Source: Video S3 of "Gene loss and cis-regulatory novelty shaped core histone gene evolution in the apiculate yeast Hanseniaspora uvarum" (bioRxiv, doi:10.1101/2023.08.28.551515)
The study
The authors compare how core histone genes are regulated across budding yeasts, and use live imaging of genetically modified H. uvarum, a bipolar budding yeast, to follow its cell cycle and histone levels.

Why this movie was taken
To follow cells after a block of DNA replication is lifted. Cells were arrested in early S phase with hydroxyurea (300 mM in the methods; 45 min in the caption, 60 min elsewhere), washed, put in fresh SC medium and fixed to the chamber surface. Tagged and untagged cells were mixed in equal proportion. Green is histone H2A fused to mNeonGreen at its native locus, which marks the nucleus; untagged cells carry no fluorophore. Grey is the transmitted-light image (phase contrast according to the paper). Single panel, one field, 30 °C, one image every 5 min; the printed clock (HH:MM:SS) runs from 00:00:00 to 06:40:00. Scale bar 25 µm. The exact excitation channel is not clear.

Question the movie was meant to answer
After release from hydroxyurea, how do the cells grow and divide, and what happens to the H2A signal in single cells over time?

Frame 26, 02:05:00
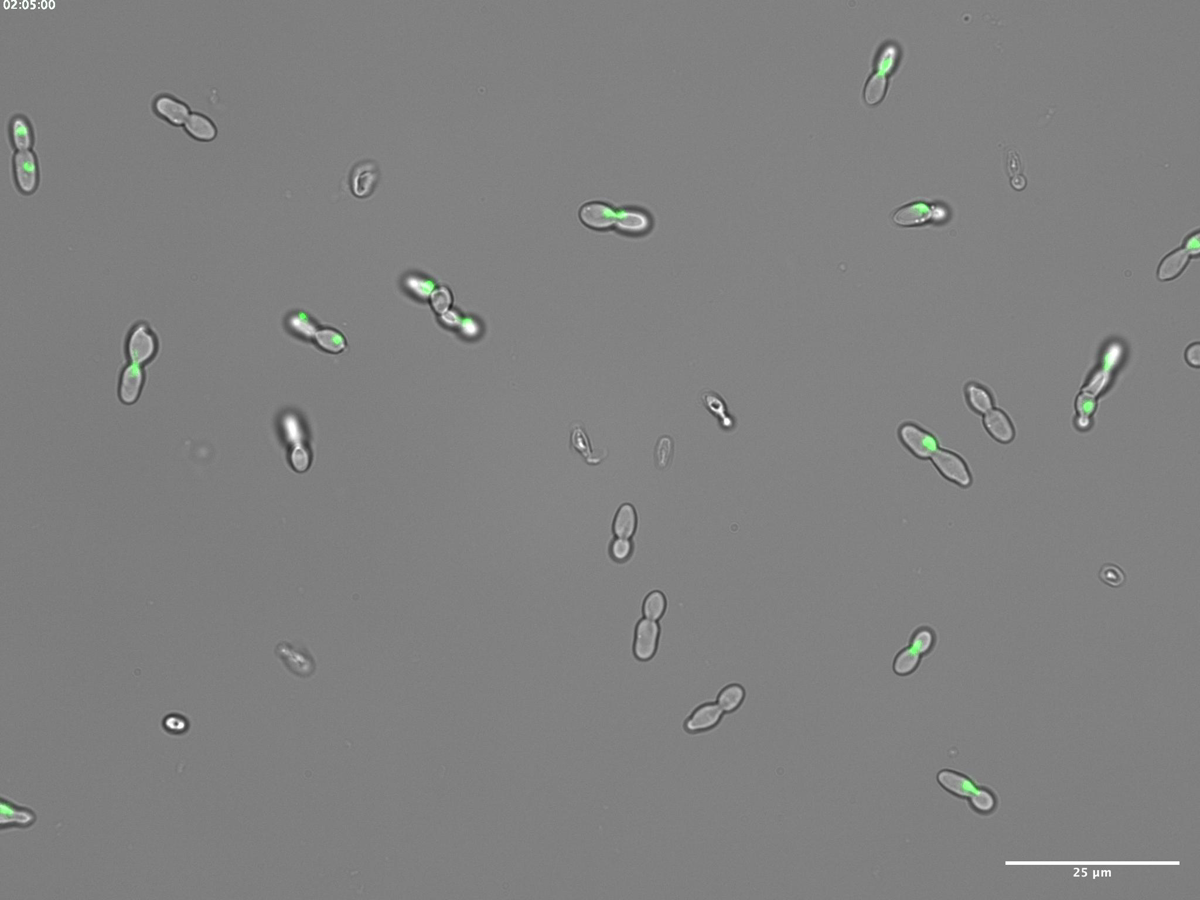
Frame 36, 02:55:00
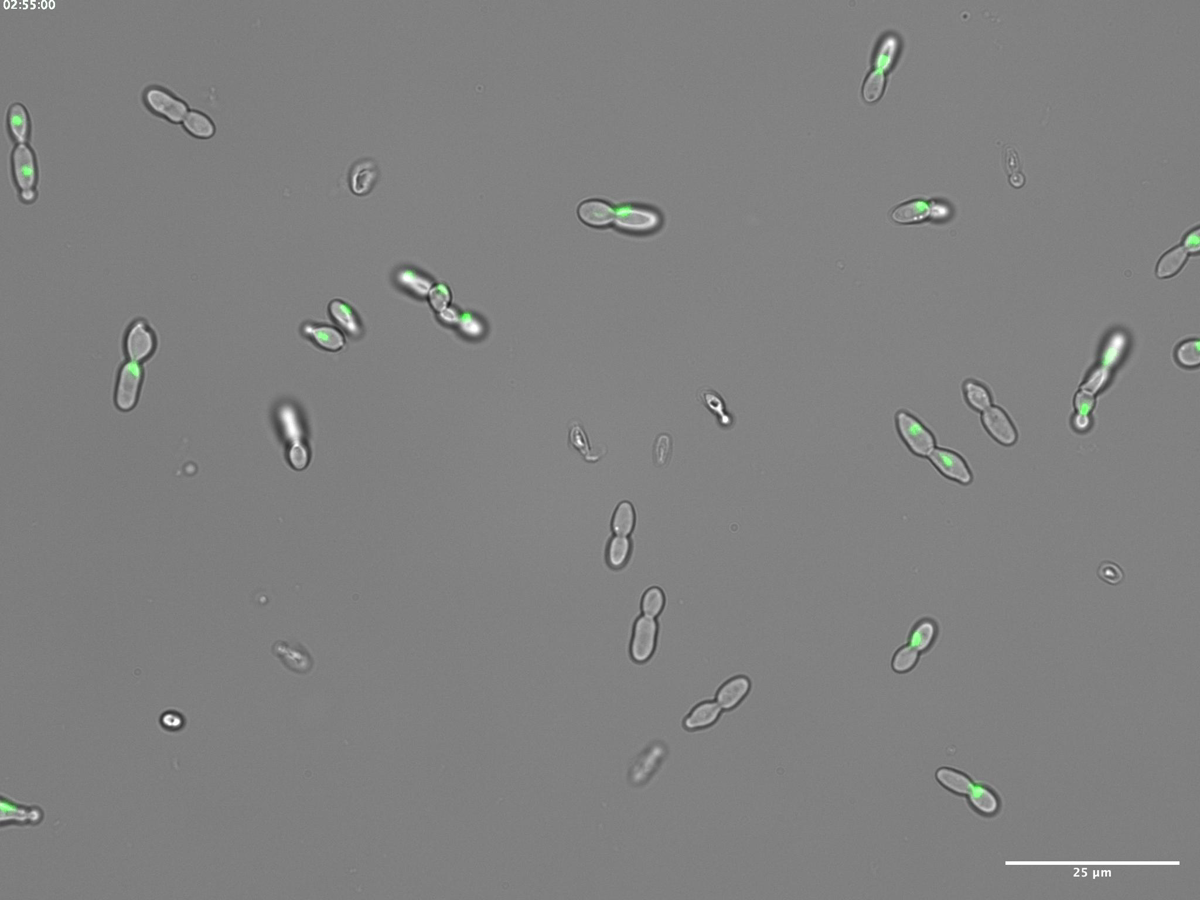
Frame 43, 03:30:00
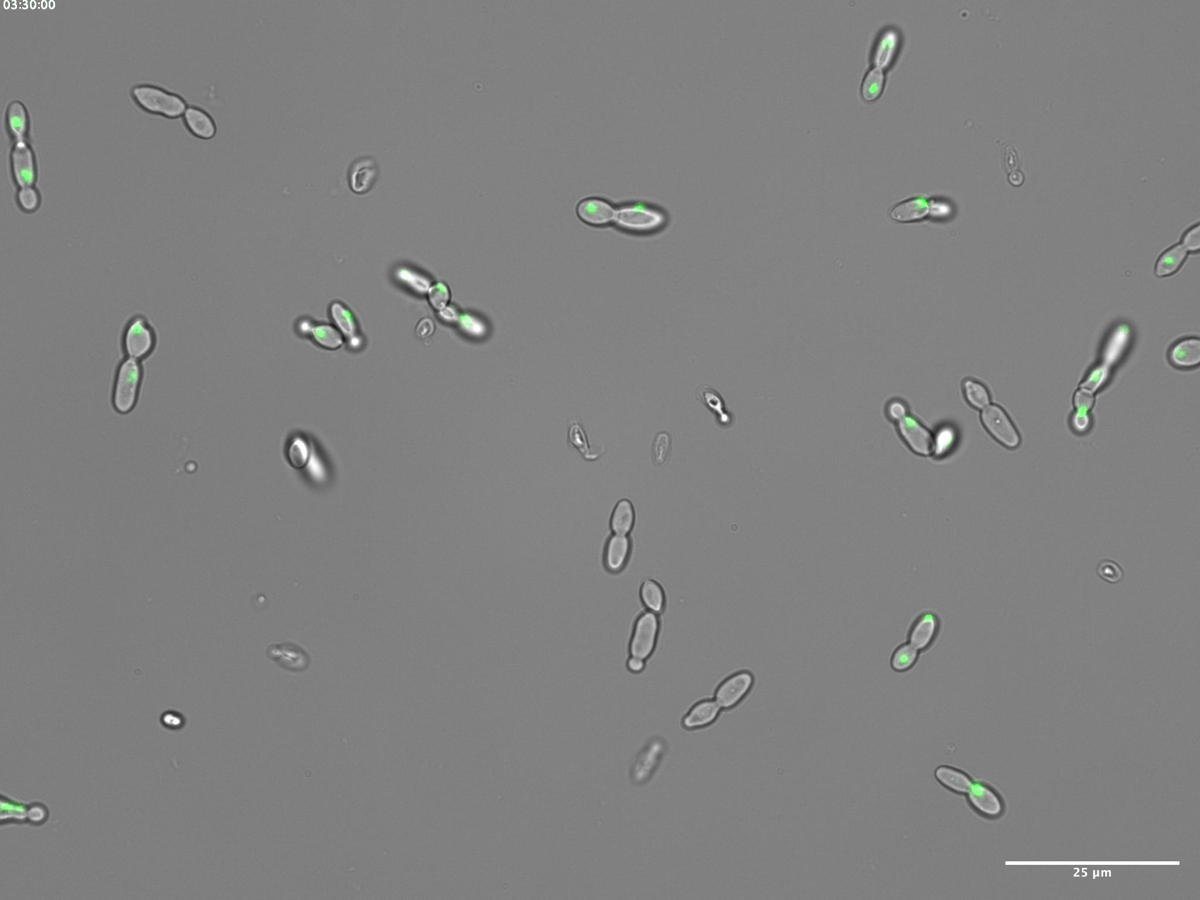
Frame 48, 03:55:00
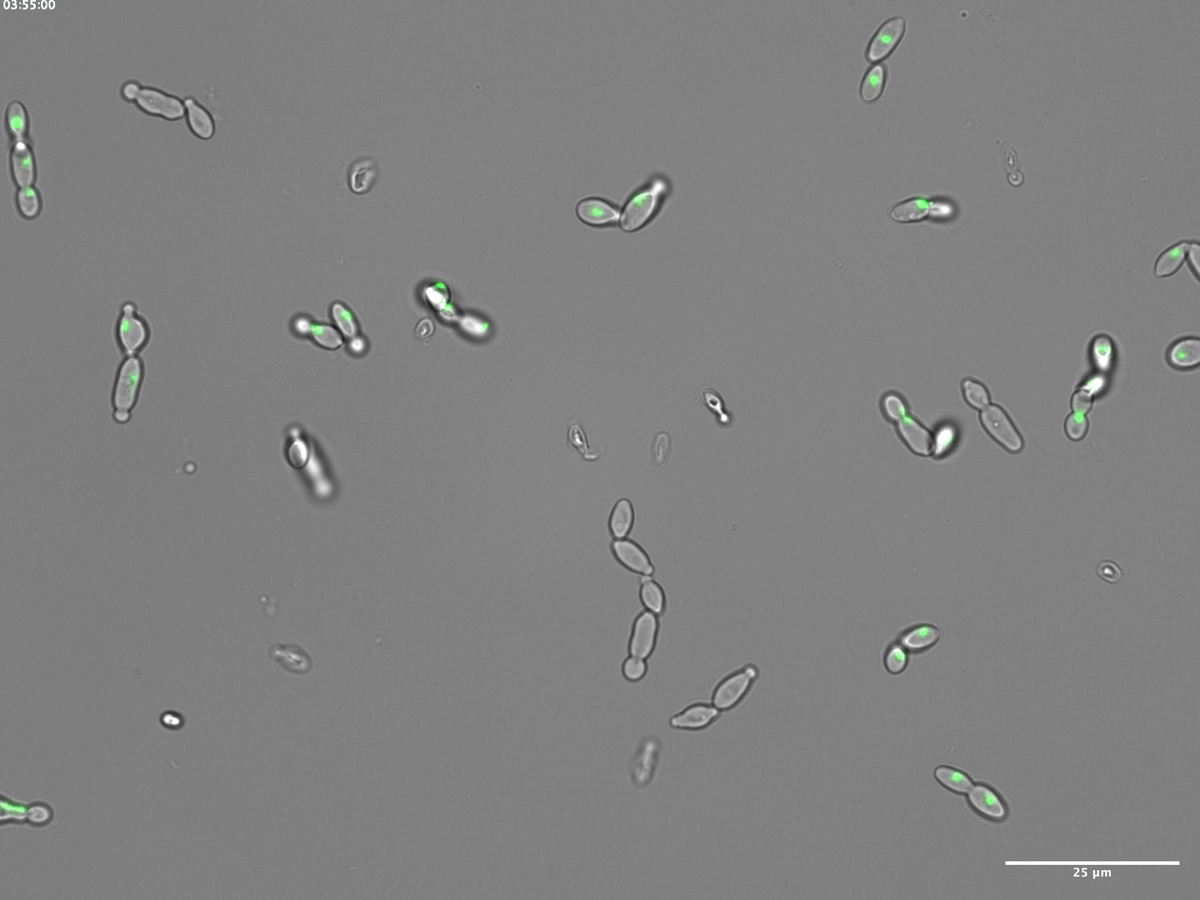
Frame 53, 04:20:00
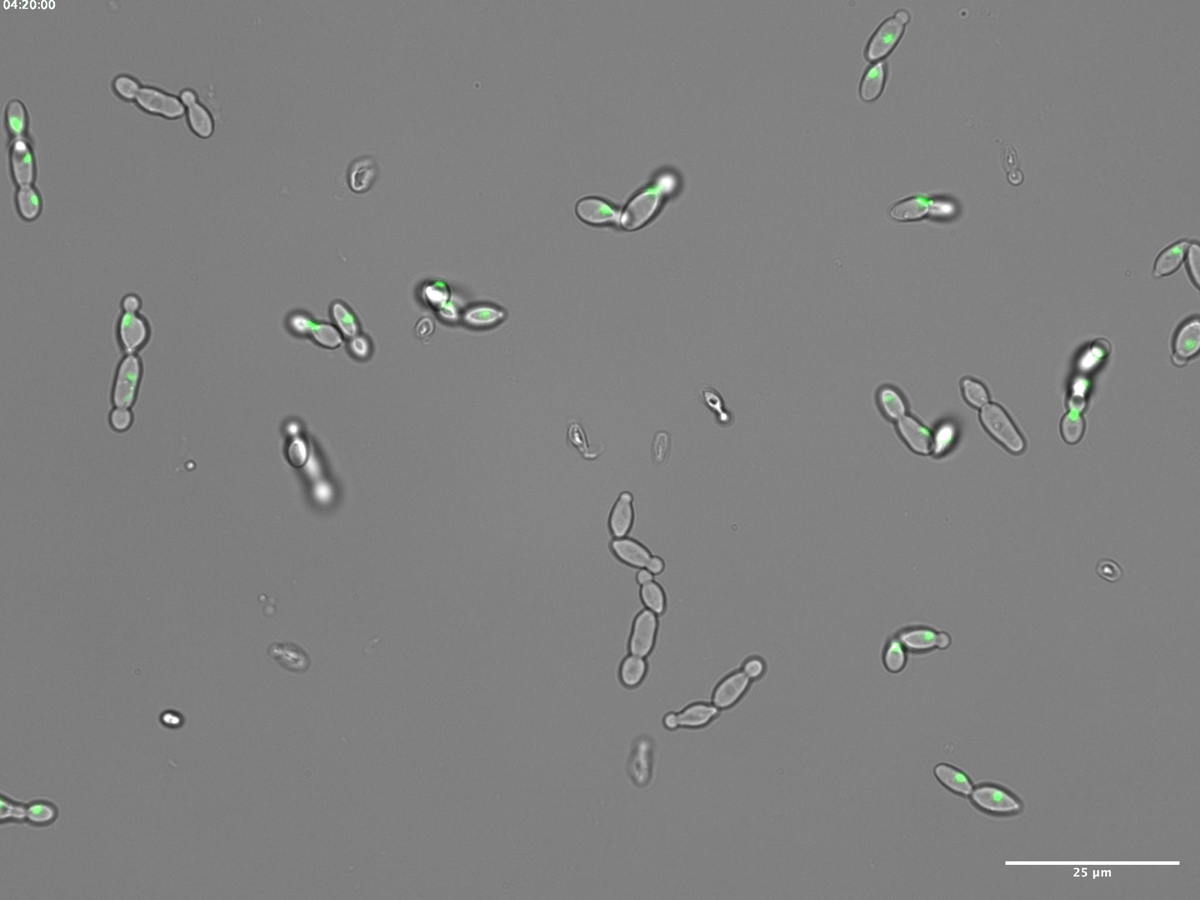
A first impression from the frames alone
H2A per nucleus is diluted over successive divisions and not restored each cycle. Seen: nuclei become several times more numerous and visibly fainter, while the undivided upper-right nucleus stays bright. Earlier notes put the typical nucleus at about 58% of its starting signal by 04:20 and about a third by 06:40. The undivided cell argues against bleaching as the main cause. Inference: cells may start recovery with excess nuclear H2A and dilute it toward a normal set point, or histone production may stay depressed for more than a generation after the block. These make opposite predictions: a plateau versus a continued fall followed by recovery.

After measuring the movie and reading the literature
Histone halves each division, then partly recovers
After a DNA-replication block, yeast nuclei share out the histone they already hold at the first division and then regain part of it in the next cycle; the paper already plots this pattern, and the overall fading in this movie cannot be read as a lasting failure to make histone.

First, what cannot be tested: there is no mock-treated movie on matching settings, no bleaching curve and no absolute scale. Claims about mechanism therefore stay inferred.

The question is whether cells released from a replication block keep losing histone H2A without replacing it. The fading is real in the pixels. As nuclei go from 15 to 54, median signal per nucleus falls to 63% by frame 53 and 37% by frame 81; correction for saturated pixels leaves 37%. Total green rises by about a quarter, so the signal is being shared rather than simply lost.

Before the first nuclear division, seven families change little (median 1.10-fold, range 0.95-1.26). At anaphase, daughters together keep about 0.92 of the parent (seven events). In the next cycle the signal rises in 10 of 10 curated tracks from seven families, median 1.47-fold, and in 7 of 7 family totals measured without tracking. I removed an eleventh track after its frames showed a false split. A re-track of ten mostly overlapping nuclei gives a median of 1.35, with one barely rising. So 'not restored each cycle' is too strong: there is little gain in the first cycle and partial regain in the second.

Some measurements go against a tidy story. The second peak is only 0.66 of the first, below it in 10 of 10 tracks. The bright comparison cell is still cycling, with a growing bud and its nucleus in the neck, and its signal creeps up under heavy clipping, so part of any rise may be optical. A family at the frame edge, excluded from the test, rises early.

The source paper already plots constant H2A, halving, and second-cycle synthesis (Fig 5C-G), as does its published version, PMC10917516. Its averaged second peak is higher than the first; the movie's is lower. Unarrested cells in Video S2 also lose signal late, including total signal, with a focus change. I infer that detection loss and cell selection explain the gap, leaving about 12% for real excess H2A or slow synthesis.

A warning for users: Fig S8B shows the bottom-right cell with times half those stamped here in four of four matched panels. The halved times fit the stated 60-120 min to first division better, so this movie's interval is probably 2.5 min, though the figure's clock could be wrong.

Verdict: the core is in the paper; the rest is an uncalibrated discrepancy.

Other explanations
1. Synthesis depressed for more than one generation: a complete block is opposed by 10 of 10 curated tracks and Fig 5F-G; a reduced second-cycle rate fits the 0.66 peak and is not excluded (about 15%).
2. Excess H2A from the arrest diluted to a set point: for, second peak below first in 10 of 10; against, flow cytometry places arrested cells near, not above, mitotic level (Fig 5C) and Fig 5F has the second peak higher. No absolute calibration (about 15%, overlapping with 1). The reader's test, plateau versus fall and recovery, cannot be run: the movie ends within the third cycle.
3. Pure bleaching: opposed by stepwise loss at anaphase, a rising field total and the slow cell (n = 1). Bleaching masked by synthesis is not excluded; a contributor at most.
4. Clipping: rejected as the main cause; correction leaves 37%. It may inflate or hide part of single-cell changes.
5. Lower display cut-off: probably minor, as daughters sum to 0.92 of the parent.

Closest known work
Nearest: PMC10917516 (opened in passages), the published version of this study. Same: strain, experiment, no first-cycle increase, second-cycle synthesis. Differs: it reports a higher second peak; this movie's displayed pixels give a lower one in 10 of 10 tracks. Left as new: only that uncalibrated discrepancy and the clock mismatch. PMC11535423 (opened in passages): S. cerevisiae keeps histone per genome constant across nutrients; no hydroxyurea release. PMC8551654 (opened in passages): S. cerevisiae represses histone mRNA in hydroxyurea. PMC10608138 (opened in passages): Htb2-GFP follows DNA content, including in hydroxyurea, by flow cytometry. Garmendia-Torres 2018, cited by the source, was not opened.

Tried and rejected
Global medians alone: they mix cell-cycle stages. Clip-free nuclei only: none in frame 1, so a censored Gaussian fit was used. The automatic event list gave 15 intervals, all with ratios above 1; five were left out of the count: three with false splits (frames 7, 16, 23), one dependent on a false earlier split or distorted start (track 15, frames 38-49, x1.16), and one belonging to the third cycle (track 37, x1.40). Earlier count of 11 corrected to 10 after checking the frames. The bottom-left family, partly outside the frame, was excluded from the first-cycle test; its signal rises early (10.8k to 19.3k), which would go against a flat first cycle. The slow cell as a bleaching standard: n = 1, still cycling, clipped. Video S2 as a matched control: scaling, zoom and focus differ and tracking is poor. I did not establish which cells of Fig 5E, if any, are in this movie.

